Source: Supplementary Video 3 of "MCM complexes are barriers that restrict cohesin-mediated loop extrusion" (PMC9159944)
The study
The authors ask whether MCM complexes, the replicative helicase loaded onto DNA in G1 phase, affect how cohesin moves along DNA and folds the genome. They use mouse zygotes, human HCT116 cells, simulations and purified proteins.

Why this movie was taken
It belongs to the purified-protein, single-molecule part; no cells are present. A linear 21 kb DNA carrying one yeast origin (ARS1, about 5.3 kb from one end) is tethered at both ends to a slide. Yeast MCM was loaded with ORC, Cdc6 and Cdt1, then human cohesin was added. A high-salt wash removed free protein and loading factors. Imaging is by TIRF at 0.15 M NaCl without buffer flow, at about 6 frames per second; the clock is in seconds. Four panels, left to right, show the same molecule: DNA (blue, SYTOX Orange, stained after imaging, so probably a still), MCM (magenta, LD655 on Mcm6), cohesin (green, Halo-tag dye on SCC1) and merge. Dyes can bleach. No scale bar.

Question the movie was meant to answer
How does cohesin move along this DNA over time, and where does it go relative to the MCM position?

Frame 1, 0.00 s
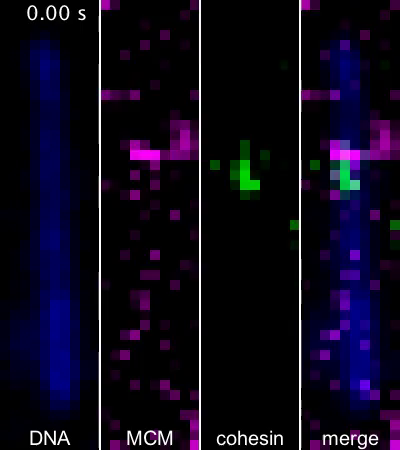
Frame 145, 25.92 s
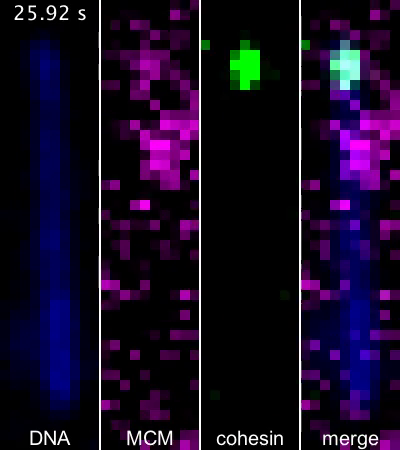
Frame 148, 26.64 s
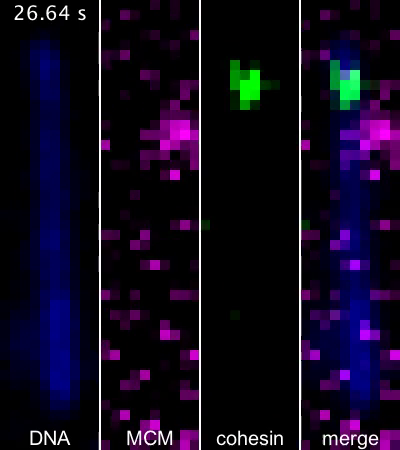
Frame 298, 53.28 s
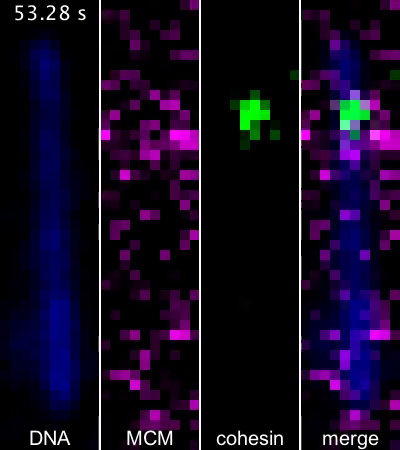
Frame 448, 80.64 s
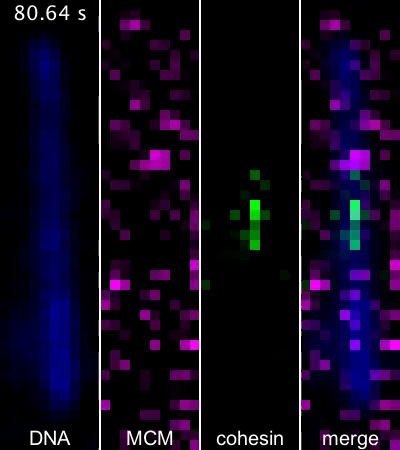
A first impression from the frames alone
MCM changes abruptly from easily passed to strongly blocking at about 21-22 s, when its signal halves. Tracking in the notes: nine passages of MCM in about 21 s, then none for about 57 s despite about twenty approaches from the short arm. MCM's signal falls by about half at about 22 s, within a second of the last passage. A passive roadblock with constant passability should not give such a burst followed by silence. Inference: either the drop is bleaching and the timing is coincidence, with cohesin or MCM changing state unseen (ring closure, DNA-binding mode, MCM conformation), or one MCM was lost and the smaller remaining complex blocks better, which would be surprising. A two-state, gated barrier is a third option.

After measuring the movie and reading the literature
Helicase barrier to cohesin: leaky, then tight
In both of the two movies where cohesin gets past a DNA-bound MCM, it first slips back and forth often and is later almost completely blocked for a minute or more; in one of them the change falls near a drop in MCM fluorescence and in the other it does not.

What could not be tested comes first: only six author-selected molecules exist as movies, so the 162-molecule analysis, varied laser power and any readout of protein state are missing. Cause and mechanism are untested.

Cohesin slides passively on this DNA, so a fixed, semi-permeable MCM should be passed at a steady rate per encounter. In this molecule cohesin crosses the MCM position eight times by a strict count up to 21.24 s (nine with the probable crossing at the start), then not until 78.84 s despite 26 entries into the MCM zone. Early permeability is 0.3 (0.08-1.0), not distinguishable from no barrier; afterwards it is at most 0.003. A constant value is rejected for 0-79 s (LR 25.5, null maximum 11.9) and less strongly for the whole record (18.8 against 13.6).

The MCM step is real: 98.7 to 54.0 at 21.24-21.96 s, without a step in the off-DNA neighbour. But the change in passability is placed only between 14.8 and 34.2 s.

Of the five other movies, one can test a switch. In SV6 cohesin crosses 19 times in 38 s, twice at 65 s, then never in 150 s (LR 44.5, null maximum 8.9), while MCM dims at about 4 and 52 s. Leaky-then-tight is thus 2 of 2 passing movies; alignment with an MCM step is 1 of 2. Two of two no-MCM controls show no change (LR 1.7 and 2.1); SV2 and SV5 are blocked throughout. In SV3 a barrier persists after MCM goes dark (0.03, LR 15 against none), so that step was bleaching; the first probably was too.

Against me: barrier placement matters (4/51 late bypasses at row 14.5); the fitted hop rate drifts; even a barrier-free simulation gives only 5.1 early crossings on average, so that test is harsh; the cohesin spot halves near 149 s and may carry more than one dye; the barrier loosens after 142 s (LR 7.8); SV3's salt differs between legends.

The paper plots this molecule in ED Fig. 9e but calls passage infrequent and pools one probability per molecule. In review the authors say individual cohesins show all outcomes, without distinct fractions. MOESM1 was not opened, for lack of calls. The nearest outside idea is that cohesin on DNA alternates between conformations (PMC5167347). What is left as new is passability changing over tens of seconds in one molecule, in two molecules.

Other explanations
1. Constant permeability plus chance. For: crossings cluster in a random walk; window and molecules were chosen after looking. Against: LR tests in SV3 and SV6; 0 of 3,000 runs at nine permeabilities gave >=8 early crossings then none. That last test is harsh: even with no barrier the simulation gives only 5.1 early crossings on average, so the early burst is high under every model tried. About 15%.
2. One MCM lost at 21 s and the remainder blocks better. For: in SV3 43-48% of the posterior for the change lies within 1 s of 22 s. Against: in SV6 the change (about 38 s, with two more crossings at 65 s) does not match the steps at 4 and 52 s; MCM position stays; the paper finds no dependence on MCM number (ED Fig. 9f, P=0.100). Not excluded for SV3 alone. About 10%.
3. Cohesin changes (entrapment mode or ring shape). For: both movies start leaky. Against or neutral: short-arm step size hardly changes (rms 3.7, then 3.5 px). Untested.
4. MCM changes conformation. No readout. Untested.
5. More than one cohesin or dye in the spot. For: long-arm brightness falls from about 1,750 to 960 near 149 s and again near 203 s. Against: no brightness step seen at 21 s, a single spot in nearly all early frames. It may explain the looser late period. About 10%.
6. Conditions not settled after buffer exchange, or illumination ageing. For: both leaky phases come early, and the hop rate drifts upward. Against: SV6 is imaged at 0.5 M NaCl without a later salt step. SV3's salt is unclear: the ED Fig. 9 legend excepts panel e from 0.15 M, the video legend says 0.15 M. About 10%.
7. Tracking, drift or display artefact. MCM stable, no duplicated kept frames, controls clean. Under 5%.

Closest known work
Nearest opened: PMC9159944, the source (passages and figures). Same molecules, with pooled bypass probabilities; what is left as new is that passability changes in time within one molecule.
PMC5167347 (opened, passages): human cohesin diffuses past obstacles of about 11 nm but not 21 nm or more; suggests the ring is partly opened 'or can rapidly alternate between different conformations'. Same idea of ring states; differs in showing no long-lived states at one barrier, and no MCM.
PMC7619401 (opened, passages): moving CMG passes cohesin in 23 of 230 events; infers a collapsed cohesin state must unfold. Active helicase, no switching of a diffusing pair.
PMC10132984 (opened, passages): CTCF blocks diffusing cohesin independently of DNA tension. Passages read show no spontaneous change of barrier strength in time.
PMC12647877 (opened, passages): SMC hinge as a gate for obstacles on single-stranded linkers. Possible mechanism, different system.
PMC8961423 and PMC7615807 (search abstracts only, not opened): RNA polymerase pushing MCM; replisomes pushing cohesin.
Eight searches of titles and abstracts found no report of a diffusing cohesin switching passability at a fixed barrier; full texts and closed papers were not covered.

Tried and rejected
Causal link to MCM loss at 21 s: not supported (SV6 out of step), though not excluded for SV3 alone. Contamination of the step by the off-DNA neighbour: rejected, it steps at 132.84 s. A permanent tight state after 21 s: rejected (0.003 against 0.03 for 142-216 s, LR 7.8), with the caveat that the cohesin spot dims then. Method check: the same fit returns permeability at or above 1 in no-MCM movies and 0 in SV2 and SV5. Measurements against my reading: weaker LR on the whole SV3 record (18.8; null maximum 13.6); early states that cannot be told from no barrier (SV3 LR 0.5, SV6 LR 3.4); 4/51 late bypasses with the barrier at row 14.5; drifting hop rate; more early crossings than even a barrier-free simulation gives on average.

